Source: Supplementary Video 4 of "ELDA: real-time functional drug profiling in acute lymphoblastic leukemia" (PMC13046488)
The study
The authors co-culture human acute lymphoblastic leukemia (ALL) cells, mostly expanded as patient-derived xenografts, with TERT-immortalized human mesenchymal stromal cells (T-MSCs) in a collagen matrix in 384-well plates, add drugs and film the wells. Software scores viability from small membrane movements, without dyes.

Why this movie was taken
It is an example assay with bortezomib, a proteasome inhibitor, at 0.2 µM. One well is shown in a single panel, in transmitted light (5× objective). ALL cells are non-adherent and look bright with a dark outline; T-MSCs differ from them in size and shape. Standard seeding is about 4,000 ALL cells and 100 T-MSCs per well. Red is a computed overlay, not a fluorescent dye: it marks pixels where motion was detected across a six-image (3 h) window. Moving stromal cells can also displace neighbours. The assay takes one image every 30 min for up to 96 h; no clock or scale bar is printed. The sample is not stated. The "clideo.com" text is a watermark.

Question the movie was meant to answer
How do the leukemia cells and the stromal cells each behave over time in the presence of this drug?

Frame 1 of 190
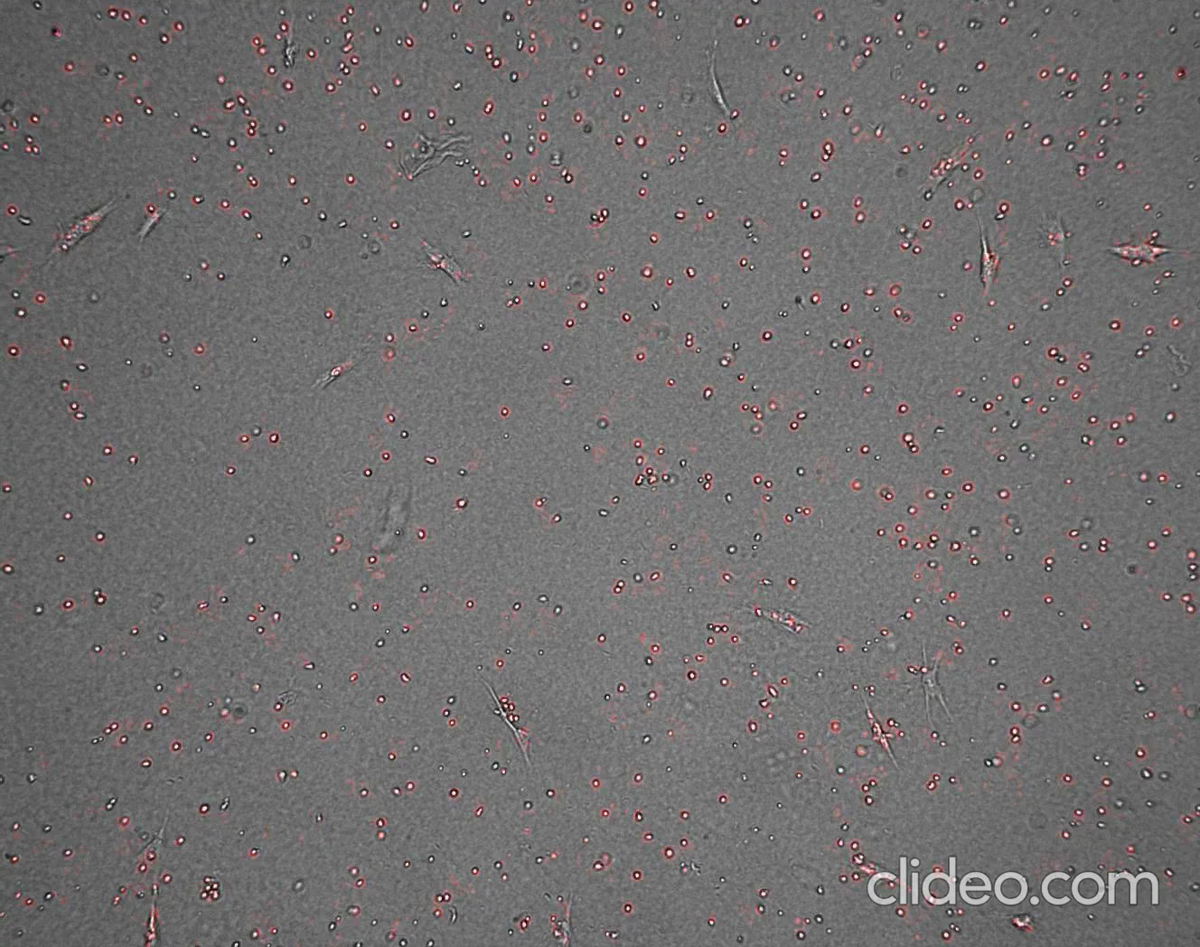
Leukemic lymphoblasts are sharing a collagen gel with a few bone-marrow-type stromal cells, and most of both populations are still mechanically active. In marrow, stromal cells supply adhesive contacts and soluble survival factors such as CXCL12, which leukemic blasts depend on; removed from that support, patient-derived ALL cells usually die within days. Here the ALL cells are the hundreds of small, round, refractile cells, lying singly or in little groups, and the T-MSCs are the scattered spindle or branched cells. Many blasts lie far from any stromal cell, so support at this density is probably largely soluble.

A living blast keeps remodelling its cortical actin, so its edge ruffles and shifts; the motion overlay rings most blasts, which reports that activity. A minority are unmarked, and some of these are small and dark: probably dead or dying at plating, though a quiet living cell would also go unmarked. Motion also fills several T-MSC bodies, consistent with spreading, migration and organelle traffic.

Bortezomib blocks the proteasome's chymotrypsin-like site. Undegraded proteins should accumulate, causing ER stress, stabilising pro-apoptotic factors such as NOXA and restraining NF-κB. The test is whether, and when, each cell type stops moving. No drug effect can be judged yet.

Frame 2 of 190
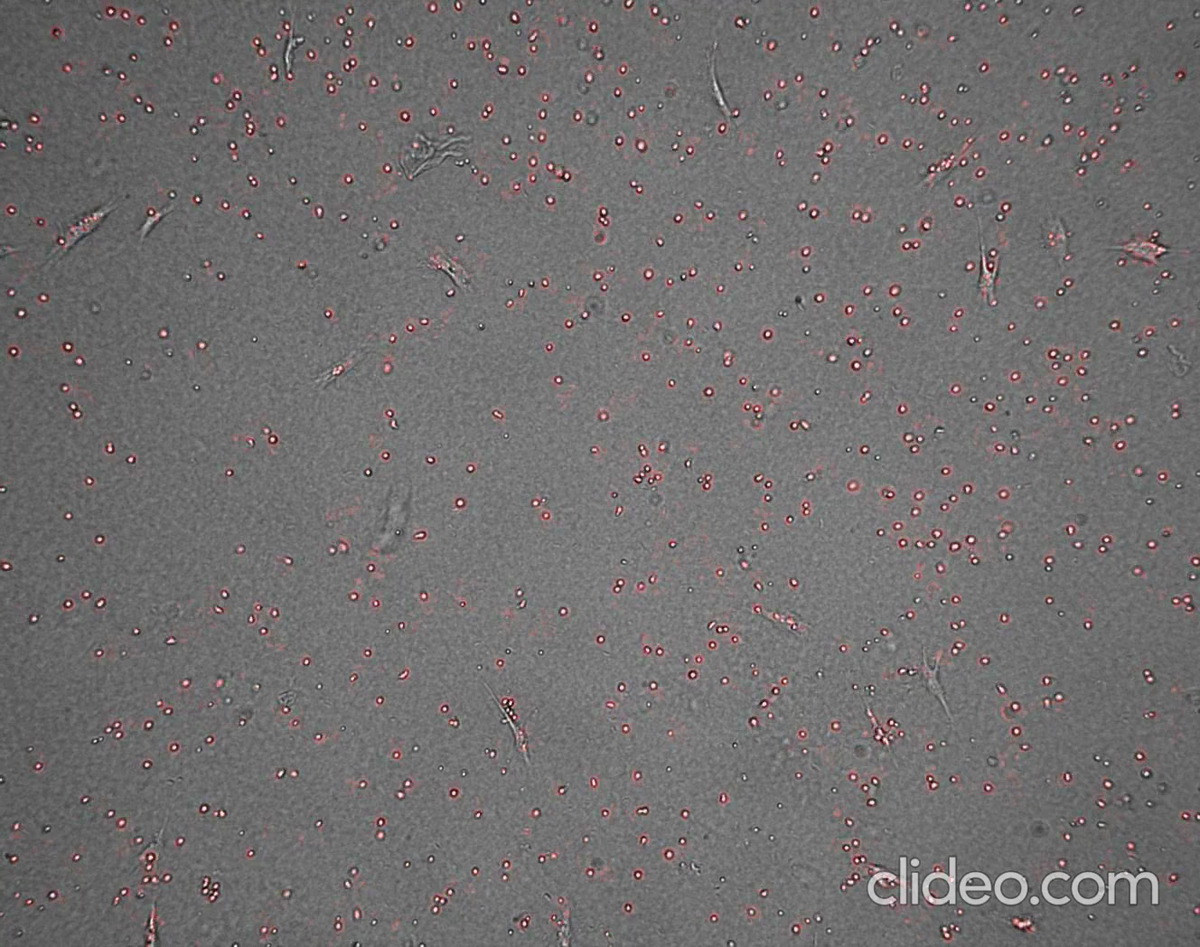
Both populations are moving: the stromal cells are reshaping fastest, and many blasts are crawling. In the lower right, one spindle T-MSC has pulled in its long trailing end and shortened into a compact body beside a tight group of blast-sized bright bodies. Its branched neighbour has gone from two rear processes to a single tapering one. Adhesion release and actomyosin contraction, the usual tail-retraction step of mesenchymal migration, probably explain both. Early drug-induced rounding is possible, but other T-MSCs keep their extended shapes.

Most blasts are still ringed by motion signal. About three in five lie within half a cell diameter of where they were, while the rest have shifted farther in one imaging step. Small dark unmarked bodies nearby have not moved, so the gel is not carrying the cells; the blasts are probably driving themselves with cortical actin and myosin. The fixed dark bodies are what I would expect of cells already dead. Some of the motion I assigned to T-MSC bodies may come from blasts lying on them. Successive overlays probably share images, so a ring gained or lost here does not yet show bortezomib sensitivity.

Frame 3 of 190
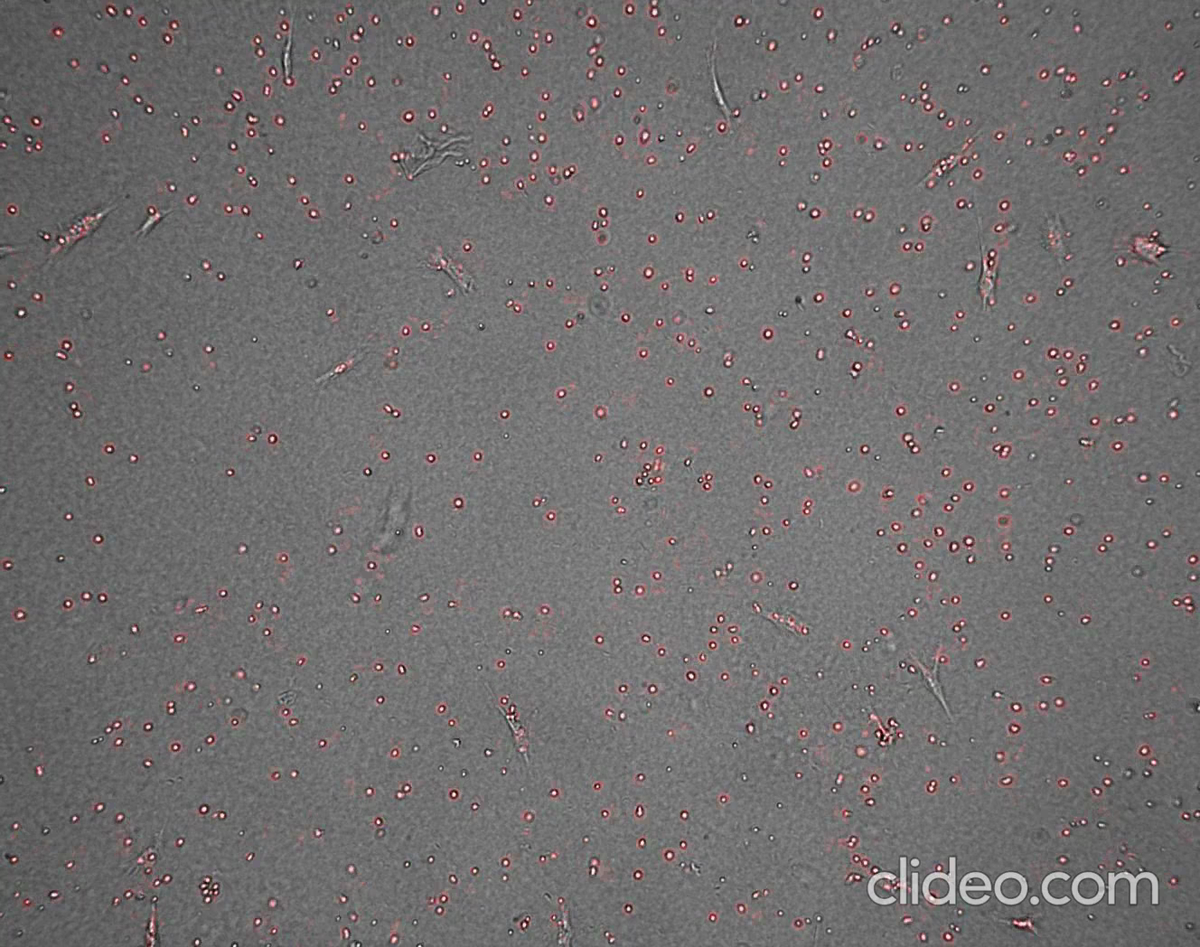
The stromal cells are still remodelling their protrusions, each in its own direction, and the blasts keep changing place individually. At the far right, a star-shaped T-MSC has drawn in its lateral spikes and become compact. The branched T-MSC has instead spread its two front arms into a wider fork while keeping its single tail. Near the lower centre, a spindle T-MSC with blasts along its flank keeps its long, thin process, so not every cell is retracting. Retraction in some cells alongside extension in another fits ordinary mesenchymal exploration, driven by actin and adhesion turnover, better than uniform toxic rounding.

Right of centre, one blast pair has gone from side by side to stacked, while small unmarked bodies nearby, including a close pair, have not shifted. About a third of all blasts again moved by more than half a cell diameter in this step, whereas three quarters of the unmarked bodies stayed in place. That contrast points to the blasts' own motility, probably actomyosin-driven. Most blasts keep their motion rings, so no bortezomib response is evident yet.

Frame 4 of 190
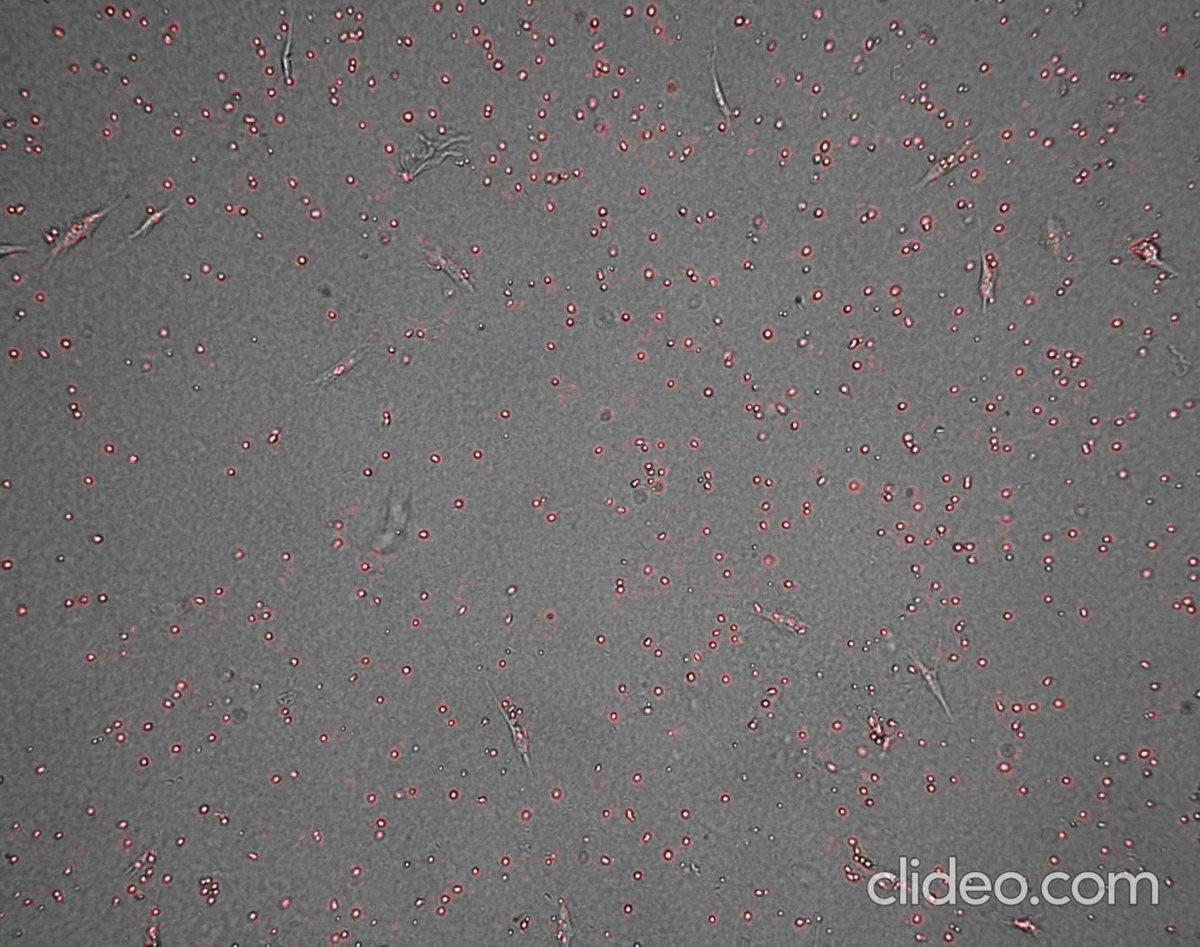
The stromal cells are extending processes again, so their retractions look like one half of a protrusion–retraction cycle rather than progressive rounding. The star-shaped T-MSC at the far right, compact a moment ago, now sends a pointed process down and to the right, away from the refractile bodies crowded over its cell body. The small spindle at the upper left has lengthened. The lower-centre T-MSC holds its long process steady, as a cell with stable matrix adhesions would. New actin polymerisation and fresh adhesions probably drive the extensions.

Right of centre, a stacked blast pair has come apart: one cell stays, while the other lies up and to the left and looks elongated, as a polarised, crawling lymphoblast would. Nearby small unmarked bodies have not shifted, which again favours individual motility over gel flow. Most blasts keep their motion rings, so neither population yet shows the loss of activity expected from bortezomib toxicity.

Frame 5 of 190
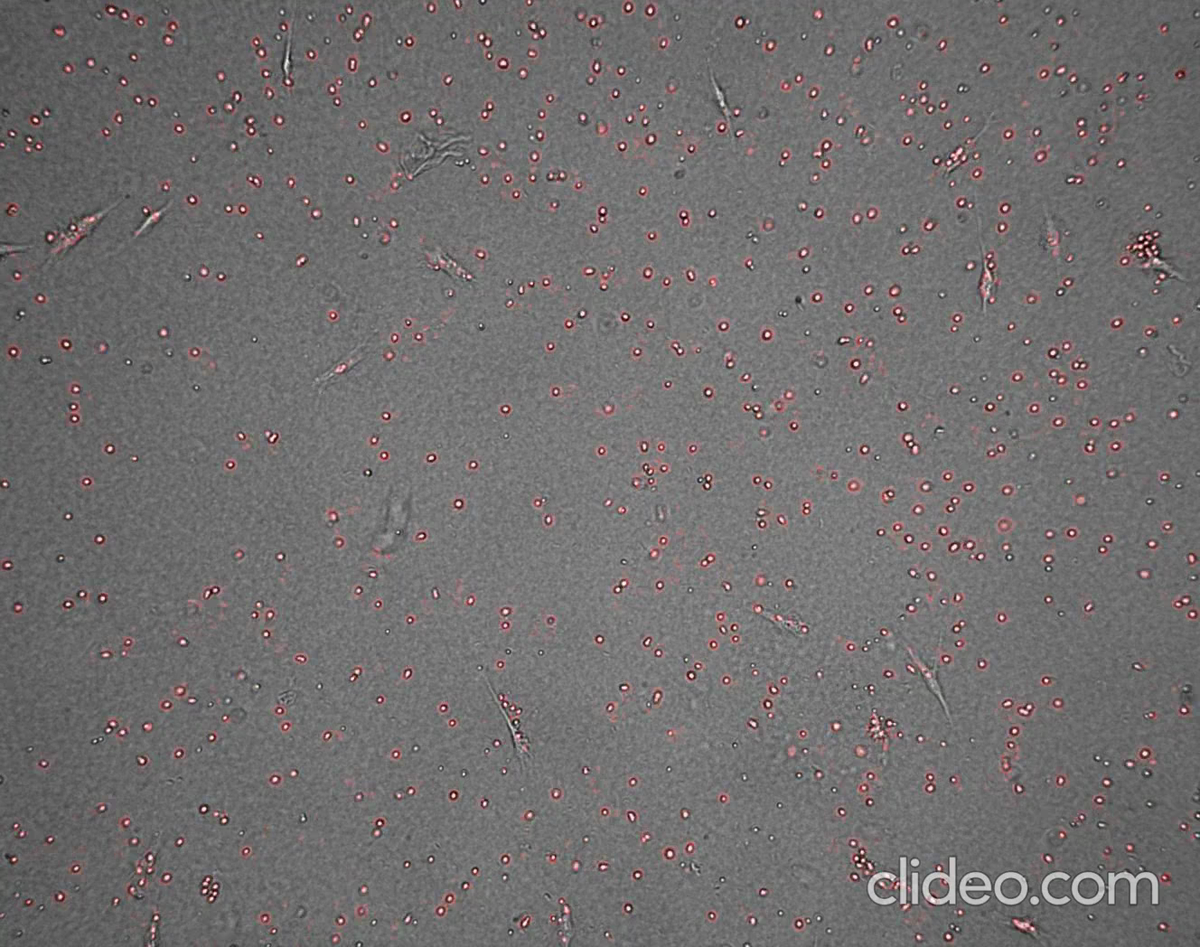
A large group of blasts has come into view where the star-shaped T-MSC was, so leukemic cells were probably sheltering beneath or on it. At the far right, this T-MSC has shifted its body toward its new process, and about fifteen refractile, blast-sized bodies now lie close-packed where roughly half as many could be made out one image earlier. The free blasts around it have not become fewer, so this is unlikely to be recruitment from nearby. Lymphoid cells are known to crawl under marrow stroma, and the T-MSC probably uncovered them as it moved off; fragments shed by the T-MSC are a less likely alternative. In other co-cultures, VLA-4–VCAM-1 adhesion holds B-ALL cells on MSCs (PMC9323332), and the same may apply here.

At the upper right, a spindle T-MSC has lost its lower-left process and shortened, with blast-sized bodies tight along it. Away from stroma, in the upper middle, one blast has left its right-hand neighbour to stack against the left one, and a touching pair farther right has separated. The small unmarked bodies nearby stay fixed. Most blasts keep their motion rings, so no bortezomib effect is yet apparent.

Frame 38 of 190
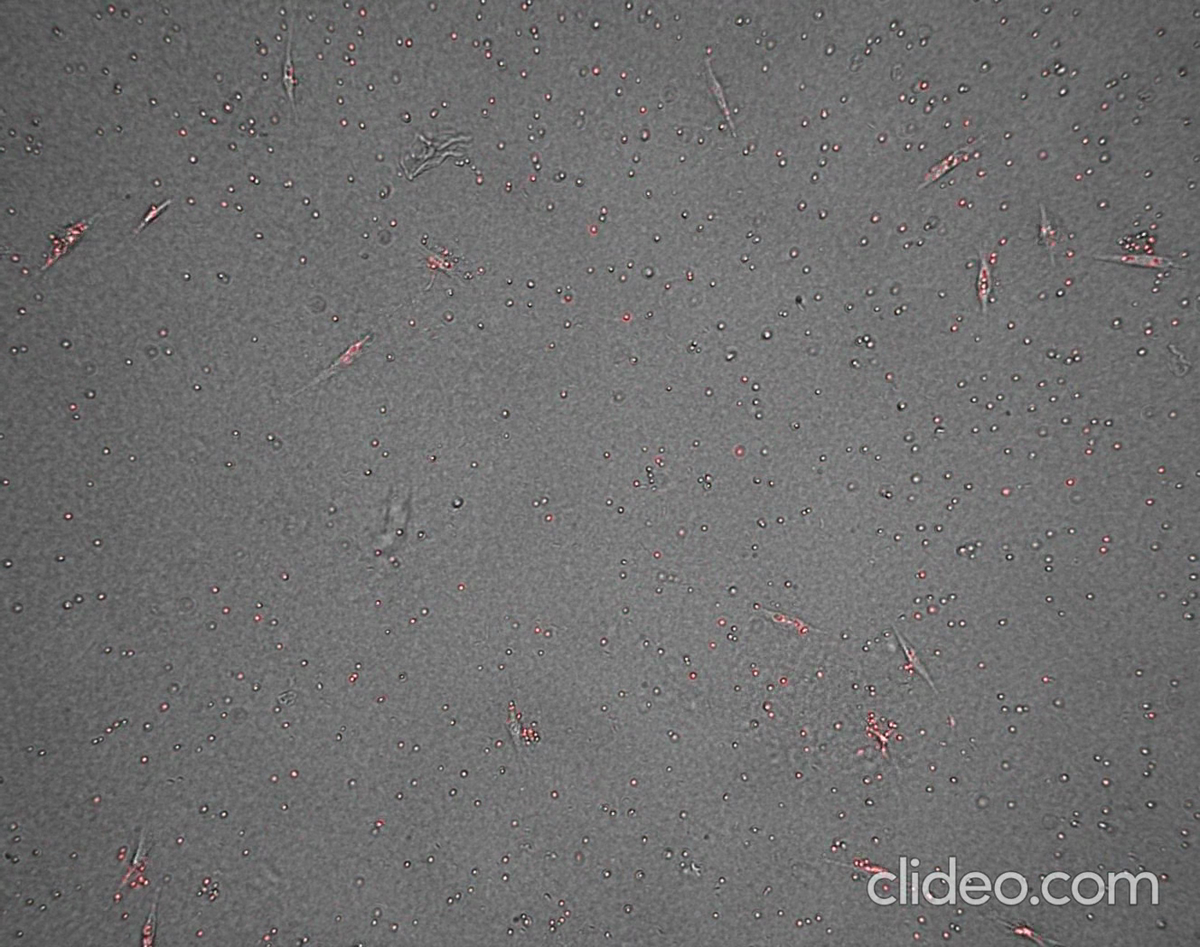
The leukemia population has largely shut down while the stromal cells stay active, so the two cell types now differ sharply. If each frame is one image, about 18.5 h have passed. The share of blasts with motion rings held near 80% for the first 5 h, fell to about half by 10 h and is now just over a quarter. The unmarked ones remain as separate, stationary bodies, many of them somewhat smaller than before. This fits apoptotic shrinkage and loss of cortical actin activity, with the gel holding the corpses in place. A delay of several hours suits proteasome blockade, since undegraded proteins must accumulate before mitochondrial death, perhaps through NOXA. Without an untreated well, though, bortezomib remains the likely cause rather than a proven one.

The T-MSCs still show motion and remodel: the far-right cell, formerly compact, is now a long spindle beneath its blast cluster, and the upper-right cell has lengthened. Their lower proliferative and secretory load may make them less sensitive.

Remaining signal is concentrated around T-MSCs: about two thirds of the bodies beside them are marked, against under a fifth of those well away. Stromal protection is possible, but moving T-MSCs could also jostle dead blasts, so those rings do not prove survival. Scattered marked blasts away from stroma are better candidates for survivors.

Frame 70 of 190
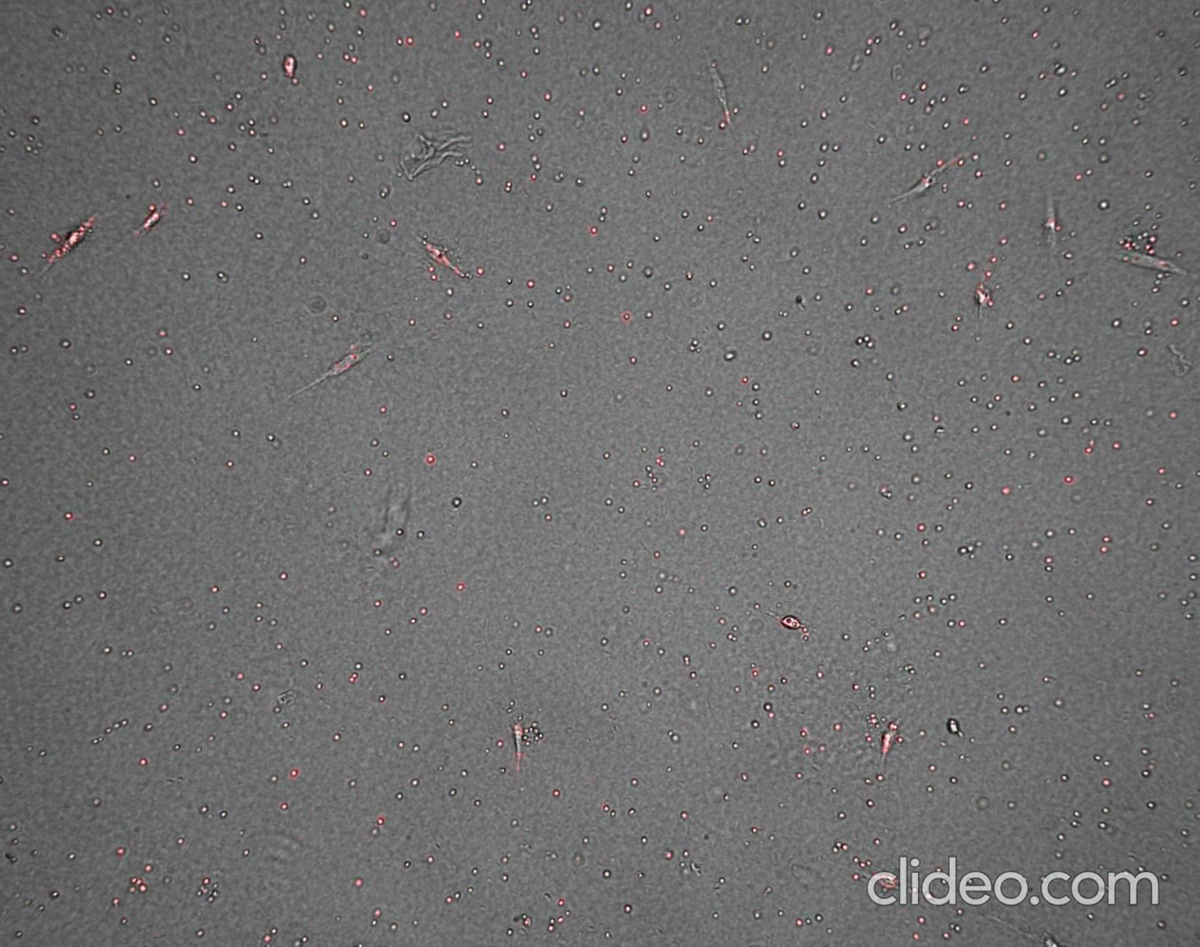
The stromal cells are now starting to fail too, so their resistance looks like a delay in at least some of them. The first to go was the spindle nearest the lower-right cluster: at about 25 h it released its rear, slid along its remaining process and within an hour or two condensed into a dense oval body, which then stopped moving and lost its motion signal. Some 7 h later, two flat spindles, one in the lower right and one at the upper left, each contracted within about one imaging step, almost together, into dense, refractile bodies that have not respread. Lasting proteotoxic stress probably drives apoptotic contraction and adhesion loss. Mitotic rounding or arrest is possible, but I see no daughters. The newly contracted cells still carry motion signal, so that signal does not guarantee health.

This qualifies my suggestion that T-MSCs are less sensitive, although several remain elongated. One at upper left of centre has lengthened, and one at the lower left, still extended, has crawled out of view.

Most blasts remain fixed and unmarked where they stopped, consistent with irreversible death. A scattered minority still shows motion away from stroma, so some may survive.

